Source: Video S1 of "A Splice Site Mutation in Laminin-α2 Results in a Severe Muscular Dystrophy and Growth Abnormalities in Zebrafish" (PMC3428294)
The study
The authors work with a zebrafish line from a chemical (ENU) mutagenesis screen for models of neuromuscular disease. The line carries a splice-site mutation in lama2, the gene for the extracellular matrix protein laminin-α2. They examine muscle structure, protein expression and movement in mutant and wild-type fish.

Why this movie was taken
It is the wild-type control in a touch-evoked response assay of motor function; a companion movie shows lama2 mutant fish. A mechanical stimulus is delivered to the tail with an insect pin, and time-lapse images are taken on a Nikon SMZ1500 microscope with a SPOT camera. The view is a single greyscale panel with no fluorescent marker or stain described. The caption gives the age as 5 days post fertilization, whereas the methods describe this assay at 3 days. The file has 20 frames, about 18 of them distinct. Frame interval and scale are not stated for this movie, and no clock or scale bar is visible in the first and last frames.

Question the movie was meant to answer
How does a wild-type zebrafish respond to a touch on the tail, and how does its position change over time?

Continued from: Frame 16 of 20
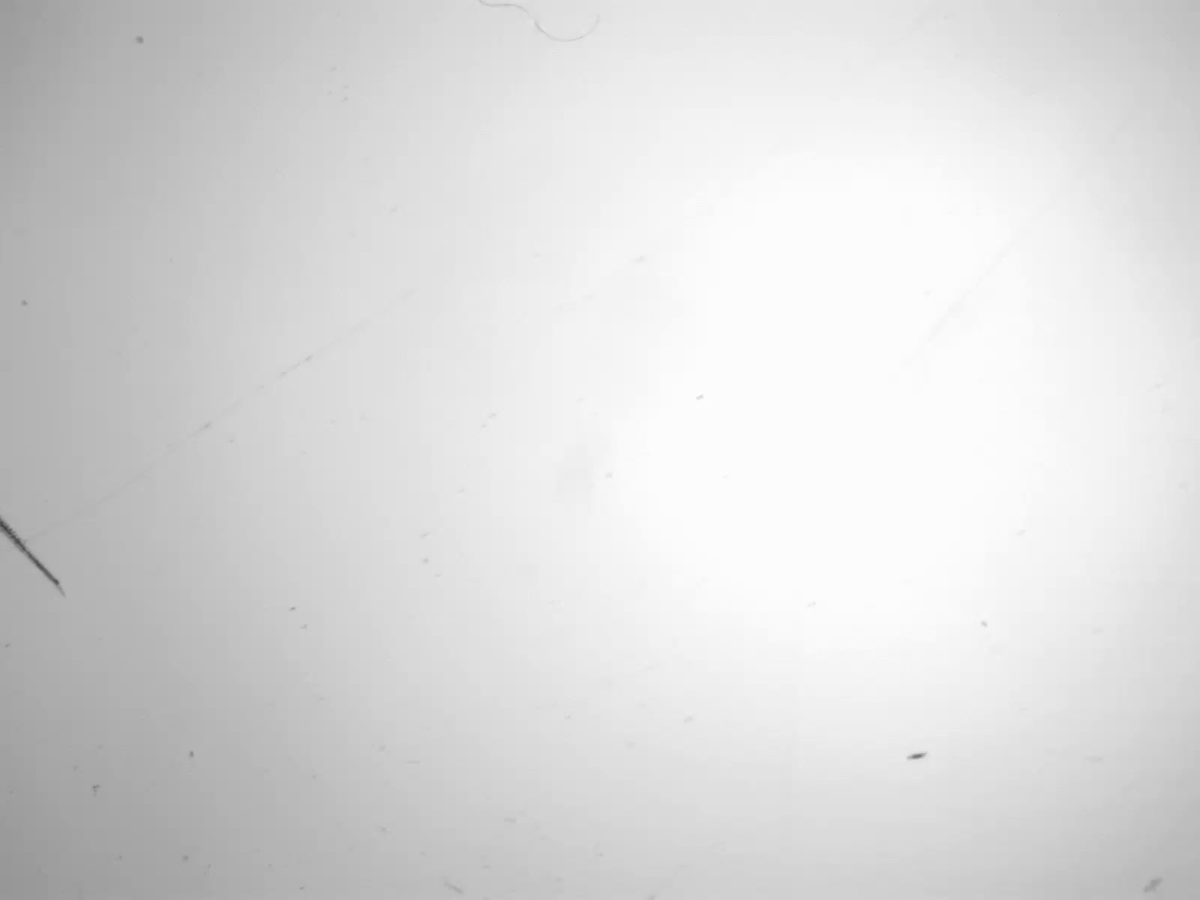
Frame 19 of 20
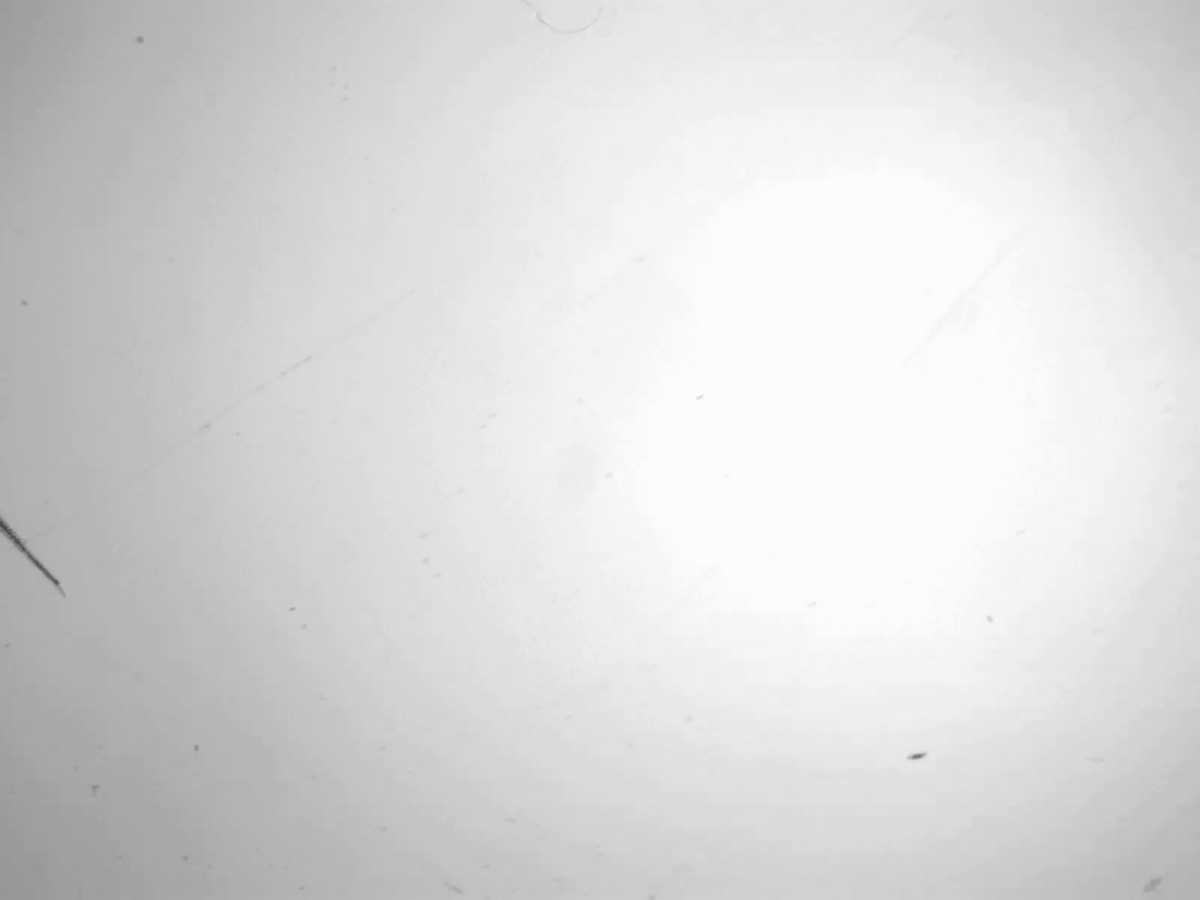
The larva keeps its resting posture through frame 19: the tail stays straight and in place, with no bend and no forward step. Zebrafish larvae at these ages can also swim without being touched, but no spontaneous bout has visibly displaced this one since its escape. A bout that returned the tail to exactly the same place between frames is possible but unlikely.

Weak drift continues around it. Two small particles far apart creep in roughly the same direction, and the curled strand slips partly out of the field that way too, each by about 3% of a body length, while most other specks stay fixed, probably on the dish. The particle nearest the tail has turned back from its earlier course. A slow, shared drift that changes direction fits residual or convective flow better than the pulsed wake of tail beats, and the fish neither follows it nor visibly swims against it.

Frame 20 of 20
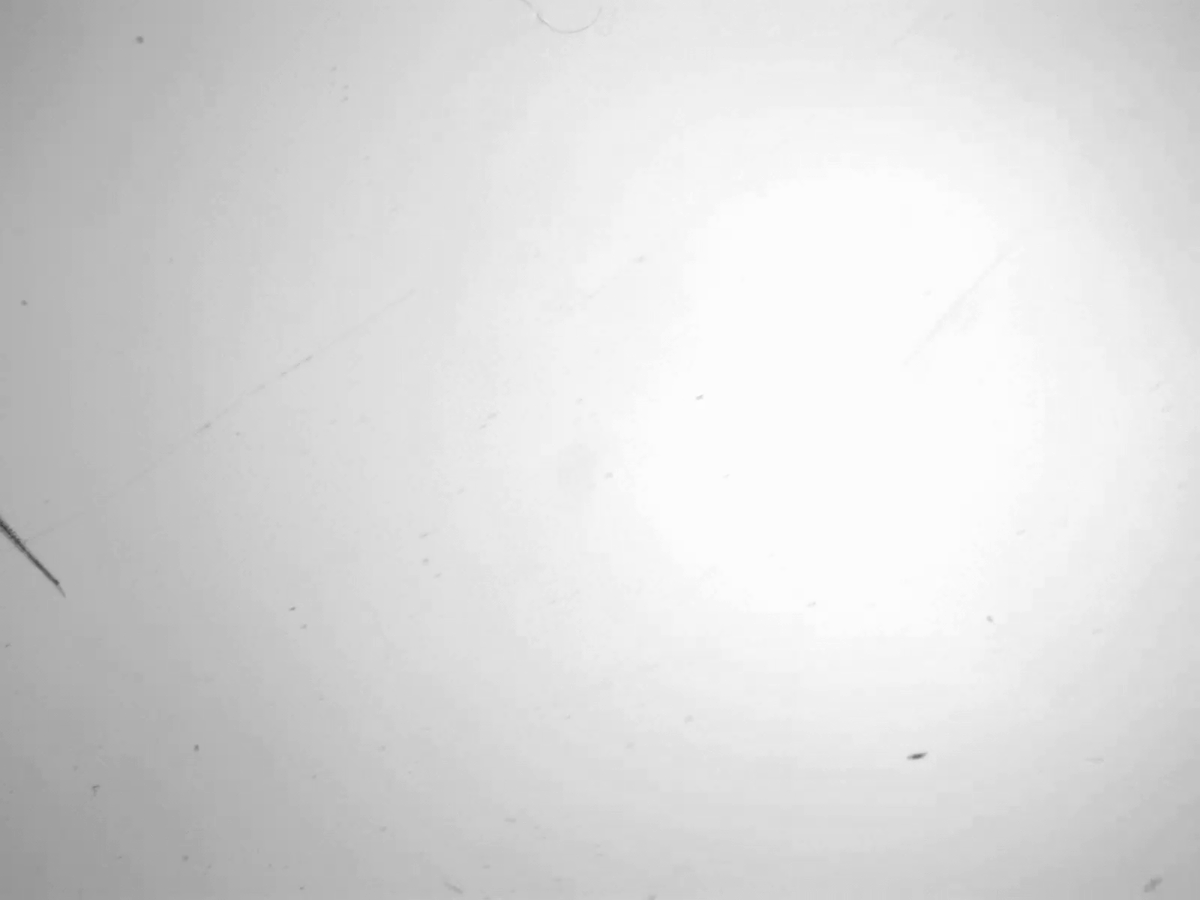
The larva is still resting with its tail in view as the movie ends, and nothing has visibly changed since frame 19. Even the drifting particles and strand hold position exactly. Because about two of the 20 frames are repeats, this is probably a duplicate, so it may add no time to the rest.

Across the whole movie, the wild-type fish held still while the pin approached, moved about two body lengths between frames 4 and 5, and then stayed put with only its tail visible. That single large displacement probably reflects a working chain from skin sensory endings through hindbrain and spinal circuits to axial muscle that transmits its force well, and the long stillness afterwards suggests that the swimming network shut off once the bout was done. The movie does not show the moment of contact, the C-bend or the tail beats, and it cannot by itself show that laminin-α2 is what makes the response strong; that depends on comparison with the lama2 mutants.

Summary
This wild-type larva converts touch into a brief bout of swimming. In zebrafish generally, skin sensory neurons recruit hindbrain and spinal circuits that alternately activate the axial muscles, whose force crosses matrix attachments containing laminin-α2. The larva stayed in place through frame 4, despite the pin overlying its trunk. By frame 5 it had moved to the field edge, leaving only about the rear third of its body in view.

It then stopped. The pin left the field by frame 6, while the tail stayed in view to the end, straight in every frame. The tail swung sideways by only about 2% of body length just after arrival, then held still from frame 10 onward. The swimming network had probably fallen quiet. Frame intervals are unknown, so these times are frame numbers only.

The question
Partly answered. The larva responded with one large displacement between frames 4 and 5, then stopped. Its tail tip ended about two body lengths away, with the visible tail pointing roughly 40 degrees from its original heading, toward the pin's side. Frames 1 and 4 show the starting position; frames 10, 16 and 20 show the persistent end position. Contact, latency, first bend and tail beats fall between frames, and no speed can be calculated. In the companion movie, the mutant's tail tip moved just under one body length in its first large step, and the fish then moved on in smaller steps until it left the field. That fits a stronger single response in the wild type, but it is one fish of each kind with unknown frame intervals, so it cannot establish the role of laminin-α2.

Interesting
1. The larva ended on the side from which the pin came, although needle touch in younger larvae gave a first turn away from the touched side (PMC4904276). Counter-bends may have redirected it after an initial turn away, or contact may have been near the midline. The end position is fairly certain, the cause is not. High-speed video with touches to known sides would test this.

2. The tail held its position while loose particles and a fibre drifted, at first fast enough near the tail to suggest a dying wake, then slowly, with the fibre reversing after frame 14 and the particle nearest the tail after about frame 17. The larva may be resting on the dish floor, where it resists the flow. I am confident of the stillness but unsure of the support; a side view with tracer particles would test it.

3. A pectoral fin appeared tucked in frame 2 and extended again by frame 4, before escape. This could be a weak response to the approaching pin, a spontaneous fin movement, or distortion by the curved water surface. Confidence is low. Sham approaches with the pin already submerged, filmed fast, would separate these.

